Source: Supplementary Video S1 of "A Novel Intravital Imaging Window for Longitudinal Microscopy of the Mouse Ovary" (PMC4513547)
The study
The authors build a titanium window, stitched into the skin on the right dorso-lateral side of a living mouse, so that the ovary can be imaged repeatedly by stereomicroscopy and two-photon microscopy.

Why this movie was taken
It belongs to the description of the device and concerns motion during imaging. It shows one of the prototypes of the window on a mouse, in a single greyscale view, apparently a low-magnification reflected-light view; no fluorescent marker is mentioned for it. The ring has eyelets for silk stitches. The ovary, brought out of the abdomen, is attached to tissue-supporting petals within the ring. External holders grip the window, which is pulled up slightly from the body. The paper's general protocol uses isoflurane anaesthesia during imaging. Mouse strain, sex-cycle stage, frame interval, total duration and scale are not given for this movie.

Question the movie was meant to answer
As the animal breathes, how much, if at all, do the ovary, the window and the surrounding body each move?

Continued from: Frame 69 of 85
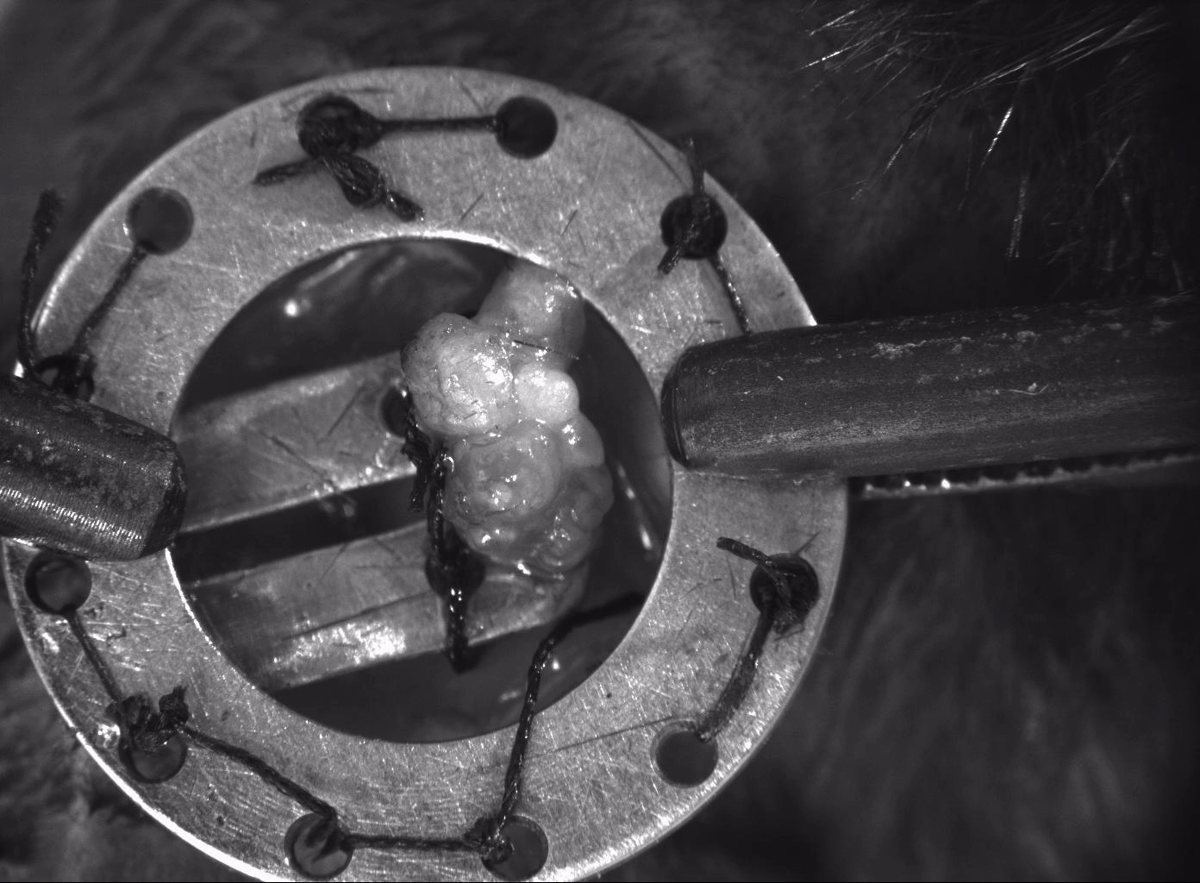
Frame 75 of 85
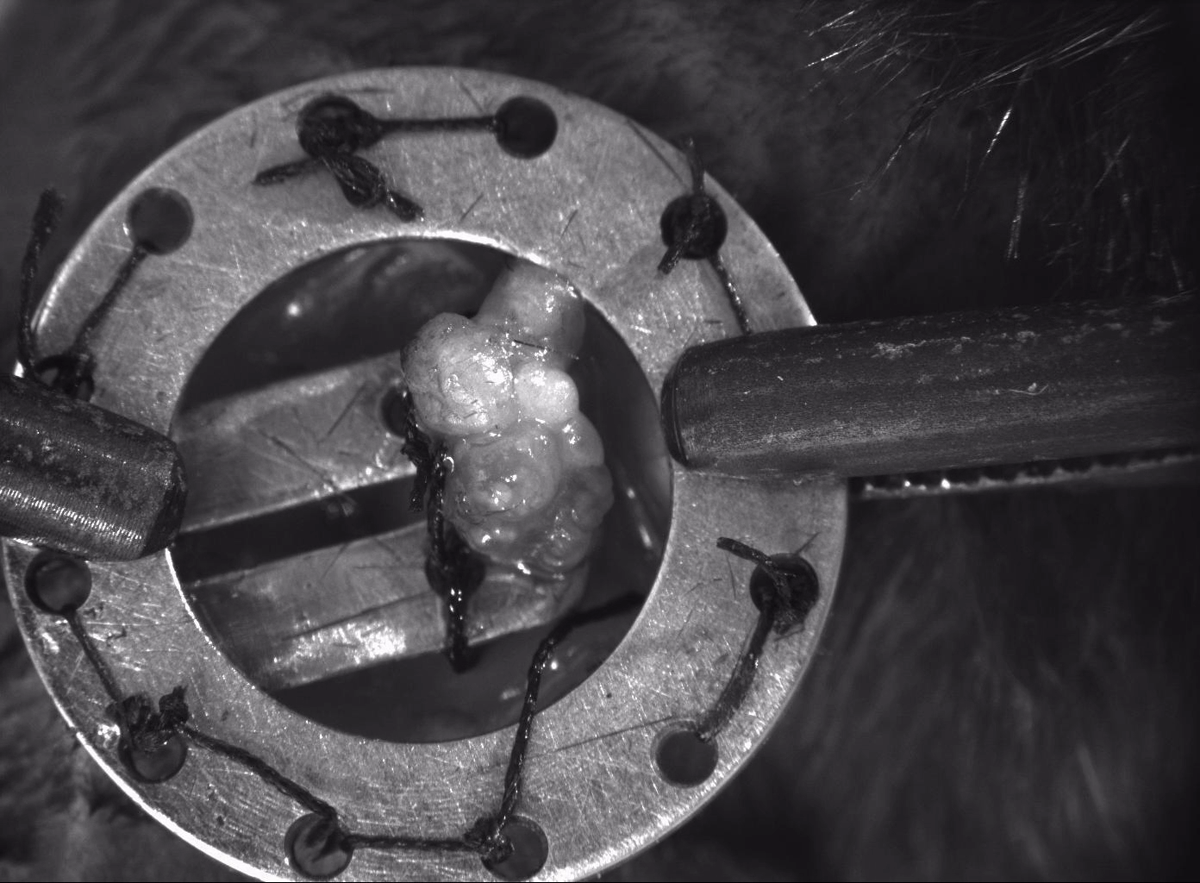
The flank has probably recoiled from the breath in progress at the start and from two more, and it is at rest in the current frame. The fur below the longer holder is streaked for two frames, displaced for one, streaked for one, displaced for one and then streaked again. Each displaced phase is therefore brief; nothing here points to a breath held over several frames.

Under the window, the deep glint beside the ovary slides away in both displaced frames and back in the rest frames, so tissue below the window still moves with the flank. The reflection between the petals changes shape along with it, which fits local tilting under the same push.

The ovary ignores the recoils, but its lobes have begun to creep inward toward the suture again, by barely a tenth of a percent of the ovarian width. The start of a second inward movement, if it goes on, would point to a repeating slow cycle in the tissue.

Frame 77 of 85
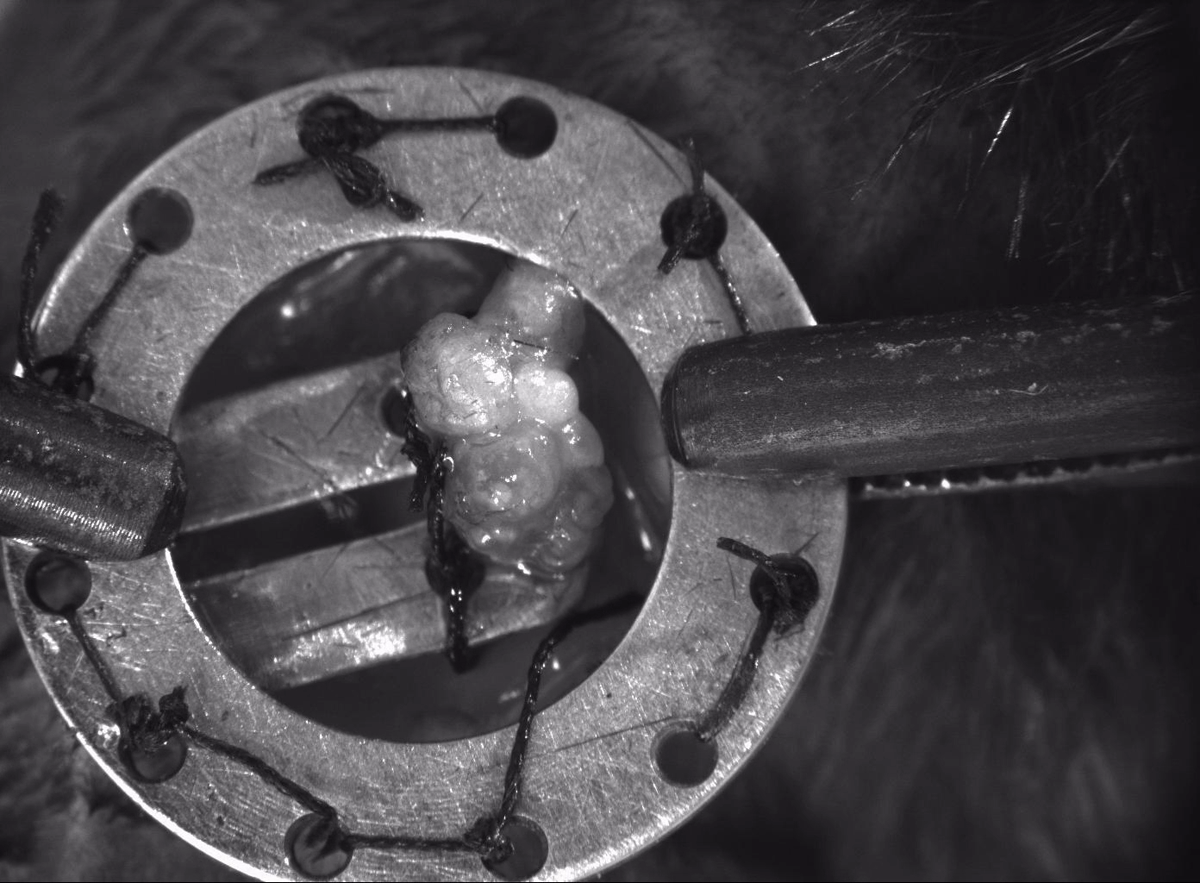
The flank has probably been displaced by another breath in the last frame, and part of the tissue under the window moves with it while the ovary stays put. The fur below the longer holder keeps its streaks for one frame, then blurs and shifts sideways. In that same step, the deep glint beside the ovary slides clearly away from it, as it has in earlier displacements. The repeated match supports a shared push from the viscera, probably driven by the diaphragm.

The reflection between the petals changes shape during this displacement, which probably reports local tilt only. Glints on the ovary's far side barely move, so the deep motion remains uneven.

The ovarian lobes, suture and ring keep their alignment, with no visible tug through the tissue under the ring edge. The held petals probably still shield the ovary from the breath, at least within the image plane, while its own slow inward creep continues too gradually to show between two frames.

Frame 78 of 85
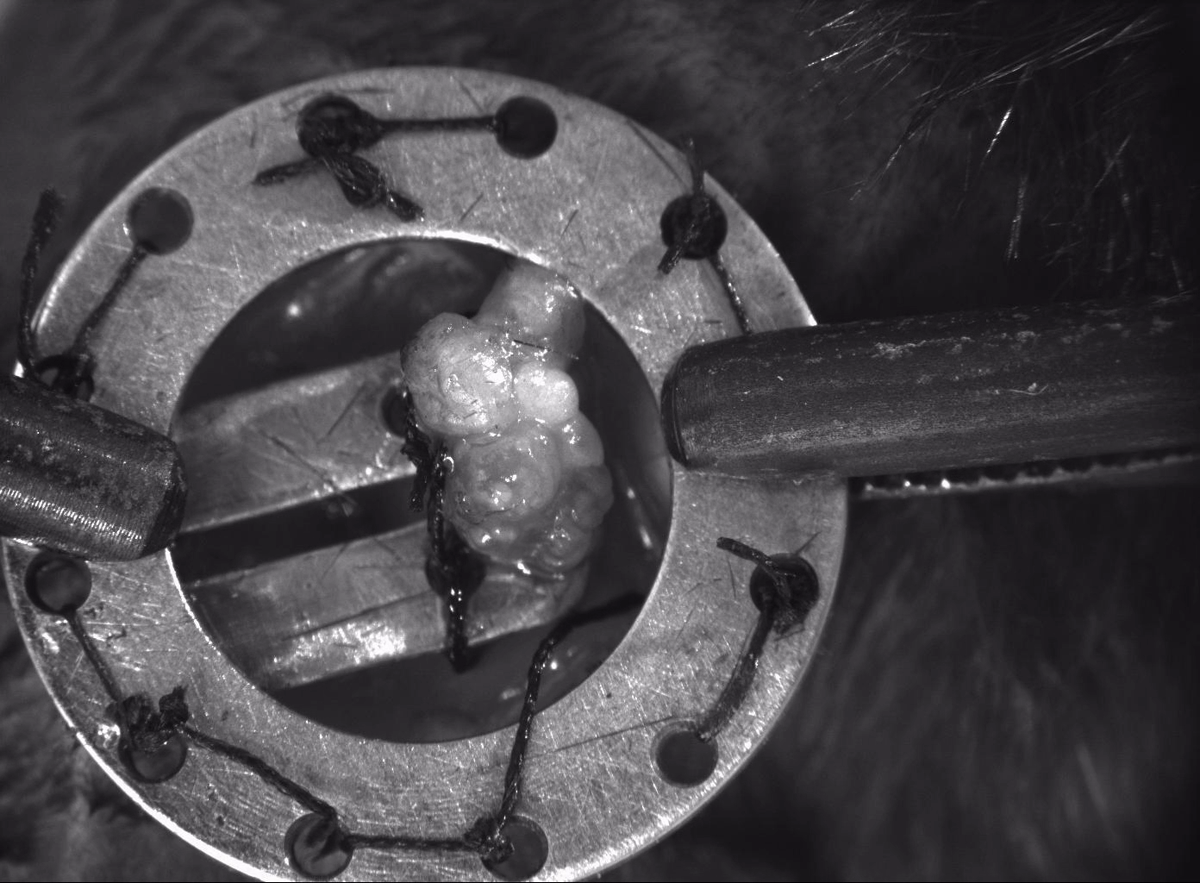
The flank has probably recoiled from the breath that displaced it one frame ago, and the tissue beneath the window has followed while the ovary stays put. The fur below the longer holder regains its streaks, and the deep glint beside the ovary slides slightly back toward it, reversing the previous step. This out-and-back pair repeats what earlier breaths did, so the shared push from the viscera gains support; relaxation of the diaphragm with elastic recoil would release it. The displaced state was again caught in only one frame, too few to time the breath.

The reflection between the petals and the pale streaks near the ring edge change shape, while the glints on the ovary's far side barely move, so the deep surface still seems to tilt unevenly.

The ovarian lobes keep their outlines, highlights and place against the suture, and the tissue entering under the ring shows no pull. The petals and held ring therefore probably resist the small force that the pedicle transmits, at least within the image plane.

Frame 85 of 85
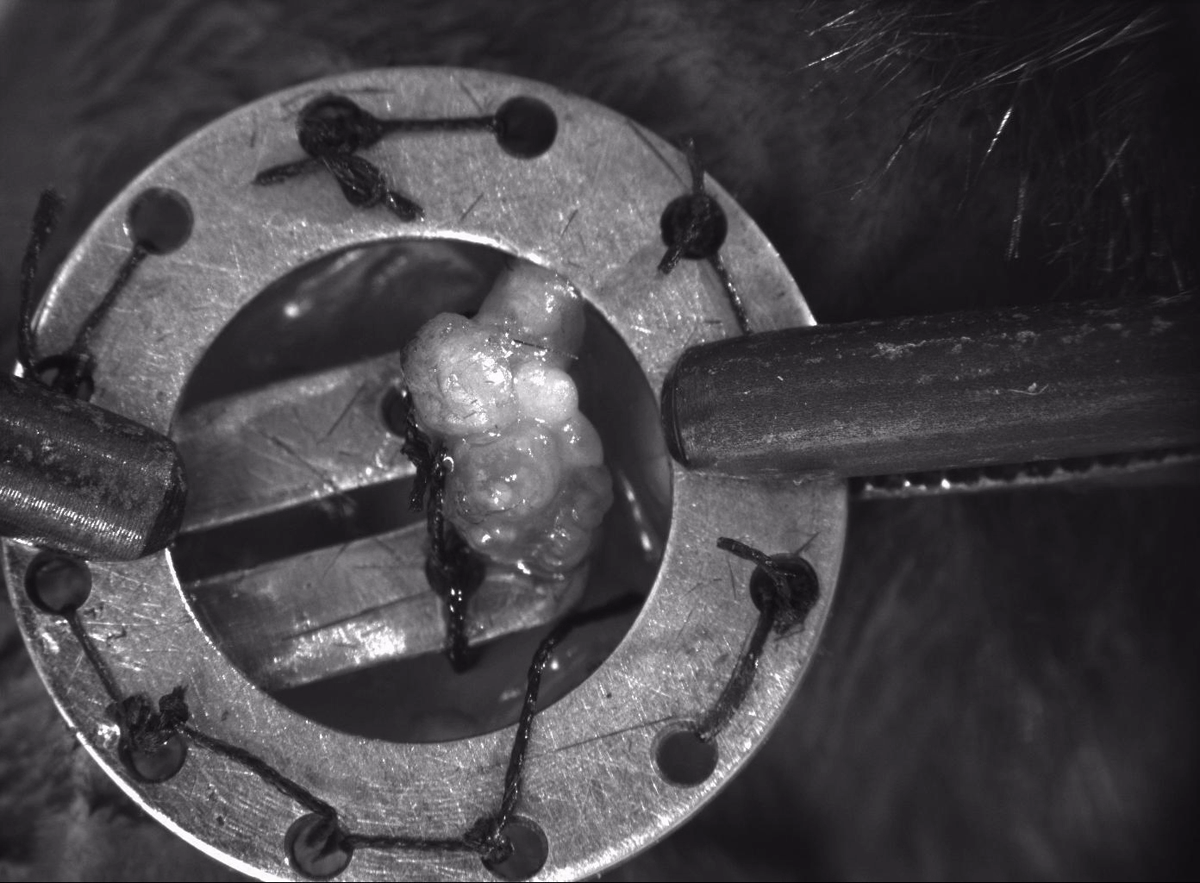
The flank is probably displaced by one more breath in the movie's final frame, and the ovary again does not follow. The fur below the longer holder stays streaked for three frames, is displaced once in mid-interval, recovers, then softens over the last two frames. The longer streaked run may hide a breath that fell between frames. The deep glint beside the ovary slips away from it in both displacements, which fits viscera pressing on the tissue below.

The ovary keeps creeping slowly inward toward the suture, so its outer edge ends about half a percent of the ovarian width inside where it lay at the start, partway into a second slow inward movement. The ring stays exactly in place. The flank therefore moves quickly with each breath, the deep tissue moves in step, and the ovary shows only a slow movement of its own, probably muscular. The held ring and petals probably carry the ovary while skin and pedicle yield. True breathing rate, axial motion and cellular-scale jitter cannot be judged here.

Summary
Breathing moves the mouse's flank quickly and repeatedly, the ovary does not follow, and the ovary makes a slow movement of its own. Diaphragm contraction normally presses the viscera backward and the flank outward; relaxation and elastic recoil reverse this. The flank fur is sharp and streaked when probably at rest (for example frames 1, 4, 14, 17, 20, 22, 43, 66, 75 and 78) and blurred and shifted when displaced (for example frames 5, 16, 19, 21, 33, 54, 67, 69, 77 and 82). Displaced frames recur every two or three frames almost throughout, so the rhythm is close to regular at about one breath per two and a half frames. The true rate may be higher, because each breath is sampled only two or three times and the real frame interval is unknown.

Wet tissue beneath the window moves in step with the flank in the whole movie, most clearly at the glint beside the ovary and least on the ovary's far side. The ring does not move. The ovarian lobes creep toward the suture and petals from frame 3 to about 40, the outer edge by just over one percent of the ovarian width; they shift slightly toward the ring-edge tissue in frames 48–57, relax outward to their starting place by about frame 66, and begin to creep inward again by frame 85.

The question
The movie answers this well for the image plane. The flank moves most: in full displacement its fur slides by about a twentieth of the ovary's width and leaves focus. Tissue under the window moves with it. The ring shows no detectable movement. The ovary's outer outline moves with the breath by no more than about one percent of the fur's displacement, including across the quick returns at frames 16–17, 19–22 and 77–78. Respiratory motion is therefore largely kept from the ovary, probably because the held ring and petals carry it while skin and pedicle yield. The ovary is still not motionless, because its slow movement is many times larger than any respiratory one. There is no scale, so micrometres cannot be given. Movement toward the lens and cellular-scale jitter, both important for two-photon imaging, remain untested, as does an unheld window for comparison.

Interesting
First, the ovary narrows slightly toward its suture, shifts, and relaxes over about 65 frames, some 25 breaths at the apparent rhythm, then starts again. Recovery argues against drying or slippage, and the fixed ring against camera drift. Slow smooth-muscle activity is a guess: the ovary has a smooth-muscle network in its theca-interstitial layer (PMC3999112), and the oviduct makes peristaltic movements around ovulation (PMC13128679). Vascular tone or gut movement acting through the pedicle are alternatives. Confidence that the movement is real is high, in its cause low. Longer filming with a smooth-muscle relaxant, or calcium imaging of ovarian and oviductal muscle, would test it.

Second, tissue beneath the window moves unevenly: the glint beside the ovary slides with each breath, while those on its far side barely move. Viscera may press on one side, or the ring may brace the other. Confidence is moderate, because glints exaggerate tilt. Tracking surface beads alongside a respiration sensor would test it.

Third, the ovary bears several large rounded domes, which could be large follicles or corpora lutea, and so a recently active or stimulated cycle. Some lobes may be oviduct or fat. Confidence is low to moderate; vaginal cytology, serum progesterone and histology of the same ovary would test it, with two-photon imaging of its vessels to check perfusion.

